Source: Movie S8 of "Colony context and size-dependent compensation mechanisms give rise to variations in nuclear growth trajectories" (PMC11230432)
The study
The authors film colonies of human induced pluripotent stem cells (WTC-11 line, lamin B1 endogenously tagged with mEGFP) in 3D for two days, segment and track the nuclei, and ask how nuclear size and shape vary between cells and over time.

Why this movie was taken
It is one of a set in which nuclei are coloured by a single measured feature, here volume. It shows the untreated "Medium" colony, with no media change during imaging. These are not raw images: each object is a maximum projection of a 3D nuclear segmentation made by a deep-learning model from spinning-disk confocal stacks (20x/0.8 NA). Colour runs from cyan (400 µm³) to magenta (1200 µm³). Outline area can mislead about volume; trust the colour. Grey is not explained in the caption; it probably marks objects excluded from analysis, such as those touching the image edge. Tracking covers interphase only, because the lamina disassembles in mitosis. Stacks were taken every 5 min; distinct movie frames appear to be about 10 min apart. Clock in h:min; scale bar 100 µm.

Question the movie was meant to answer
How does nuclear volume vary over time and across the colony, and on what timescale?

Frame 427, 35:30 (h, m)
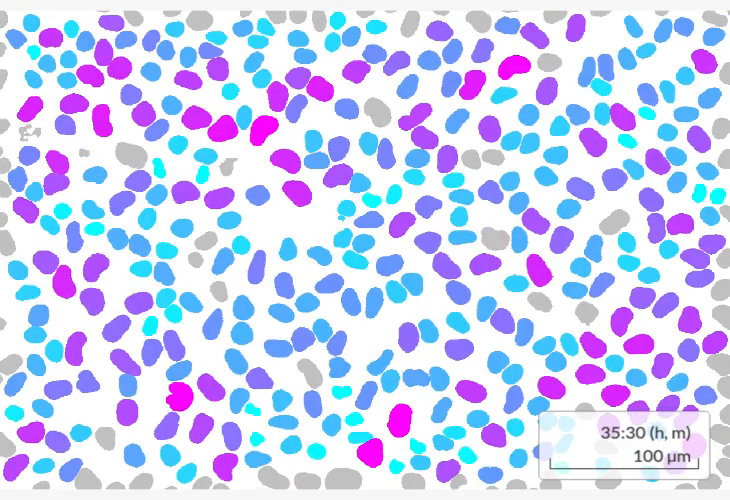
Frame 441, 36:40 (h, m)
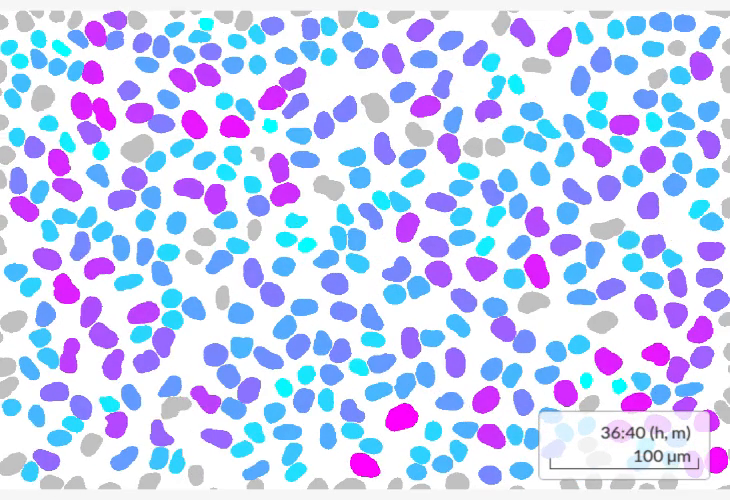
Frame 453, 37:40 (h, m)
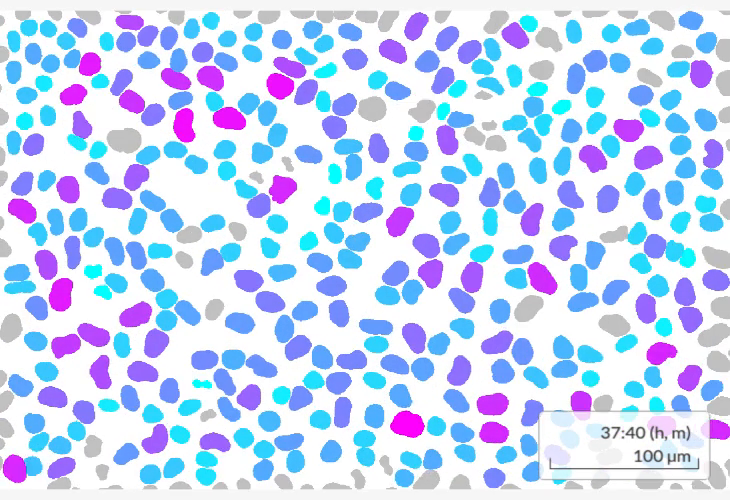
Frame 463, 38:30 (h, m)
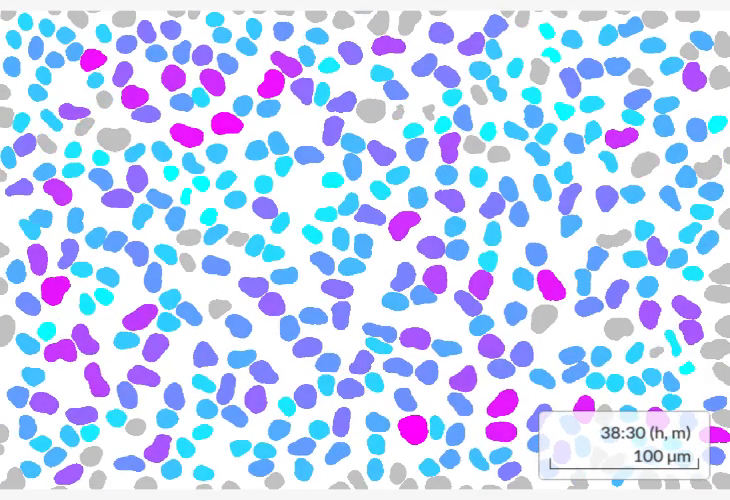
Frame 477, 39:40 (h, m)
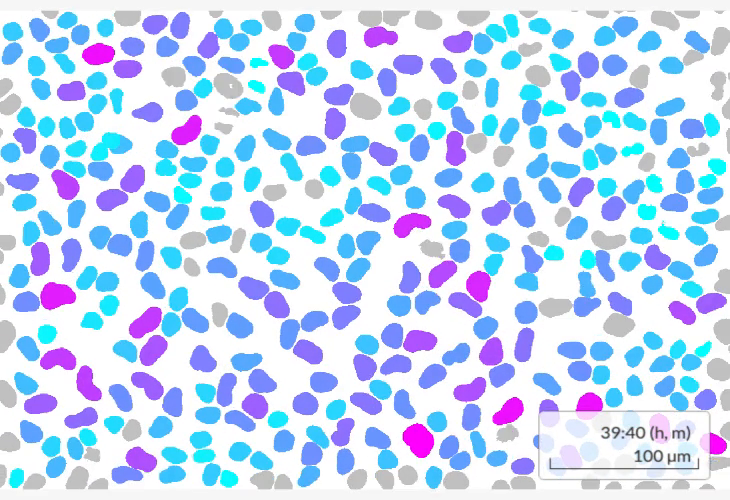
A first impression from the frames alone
Both daughters of the delayed giant may leave interphase together after only about 5.5 hours. Seen: after the giant divides, its two daughters appear as excluded objects at about 35:10 and enlarge over the next hour. They can be followed by position as two smooth, fairly large excluded nuclei through 36:40, 37:40, 38:30 and 39:10. Two excluded nuclei in the same place turn ragged together by 40:40. My earlier note described those two without linking them to the giant. Inference: if they are the same cells, both end interphase almost together, far sooner than the usual 13–16 h. A mother that replicated extra DNA or stockpiled growth could make daughters with a very short cycle. Daughters of an 85-minute mitosis could instead carry damage and die together. Either outcome would mean the mother's abnormal cycle was inherited. The link rests on position in sampled frames, and neither daughter has a scored volume.

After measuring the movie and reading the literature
Giant nucleus's two daughters die together
A stem cell with a giant nucleus divided slowly, and about five and a half hours later both of its daughters died within minutes of each other, a kind of fate the source paper already describes for daughters of such cells.

The first reader suspected that the two unscored daughters of a giant nucleus left interphase together after only about 5.5 hours, and asked whether they divided very early or died. The link and the timing are real for this one mother, and both of her two daughters died. Why they died is untested: there is no death marker, DNA content or matched control, and I found no independent repeat.

In the raw lamin B1 movie of this colony (media-3, captioned Small), the giant's lamina breaks down at frame 407 (33:50), the cell furrows at 421-422, and two small envelopes form at 423 (35:10), about 80 minutes in all. Published human pluripotent cells take about 29 minutes from chromosome condensation to cytokinesis. My own attempt at a control from this colony was too noisy to use and included longer values. The mother had been at the volume colour ceiling for at least 5.8 hours before breakdown.

The daughters can be followed in every frame to 487 with no competing object. They enlarge, plateau, then both shrink from frame 488 (40:35), 5.4 hours after envelope formation. Within 15 minutes both are ragged. In raw images the lamina crumples, brightens and breaks into fragments that linger as debris, with dark bodies in bright-field. No envelopes are rebuilt from the fragments; two small nuclei seen nearby at 514 appear to come from a neighbour's later mitosis. Fragmentation is the authors' criterion for death as opposed to mitotic breakdown. Neighbours move inward by two to four pixels per frame for three frames, then relax, while distant nuclei stay still. A very short cycle ending in division is very unlikely.

That the mother's abnormality was passed on is plausible. The sisters were about 62 pixels apart when both began to collapse in the same five-minute frame, while nuclei beside and between them survived. Against this, it is one pair, other cells nearby were dying, one sister was deformed slightly earlier, and one collapse could have triggered the other.

The source paper already reports this class. It sets aside 53 nuclei with very long growth; 42 divided, and 21 of these had daughters that died on leaving mitosis or shortly after, which the authors relate to long mitosis. Whether this mother is among them is not stated in what I read; Figs 1-6 were not opened as images. Death of both daughters is also common in freshly plated human embryonic stem cells, with a median of 8 hours after division.

What is left is a worked example with timing, of low interest.

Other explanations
1. Very short cycle ending in mitosis (the reader's first option). Predicts diffuse lamin, a rounded cell and rebuilt envelopes, as in the mother's own mitosis. Against: bright crumpling, pieces and debris, with no rebuilt nuclei from them. The pair of small grey nuclei at 514 appears to come from a neighbour's later mitosis. About 2%.
2. Tracking swap. Against: one candidate at every step from 423 to 487; same objects in sampled raw frames. About 1%.
3. Local damage or crowding rather than lineage. For: other dying cells and debris nearby. Against: violet nuclei beside and between the pair are squeezed but survive. About 15-20%.
4. One sister's collapse triggered the other's. Order is unresolved at 5 min per frame, though A was deformed earlier. Cannot be excluded; 10-15%.
5. Segmentation artefact. Against: seen in raw lamin and bright-field. Under 1%.

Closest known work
Nearest: PMC11230432 (source, opened): the same class of event in the same dataset. Left over here is only this pair's timing and within-frame synchrony.
PMC4110749 (passages opened): human ES cells; both daughters dying without dividing followed 62% of normal cells' first divisions after plating, median death 8 h after division. Same sister-pair death and similar delay; differs in freshly plated cells and no giant mother.
PMC6411485 (passages opened): normal hPSC mitosis about 29 min; drug-arrested cells die in mitosis, reported as TP53-independent; differs in that death here comes in a later interphase.
PMC11466822 (review, passages opened): mitotic delay activates p53 through USP28 and 53BP1; not tested here.
PMC11789280 (passages opened): chromosome number change in iPSCs gives apoptosis and, in survivors, enlarged nuclei; drug-induced.
PMC12550545 and PMC6303304: search results only, not opened.

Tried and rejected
Automated mitosis length for other divisions: 22 matches, median 47.5 min, 5-95% range 25-190 min, several 'mothers' too small to divide. This gives no usable control, and several matches were longer than 80 min, so this colony's data do not by themselves show that the mother's mitosis was abnormal. First backward track of the giant failed from a wrong seed; the second was lost before frame 336. Views around three other large-nucleus endings were inconclusive. Short-cycle reading rejected on raw lamin. An earlier draft gave the sisters' separation as about 45 px; that is after they had been drawn together (489), and before collapse (487) it was about 62 px.

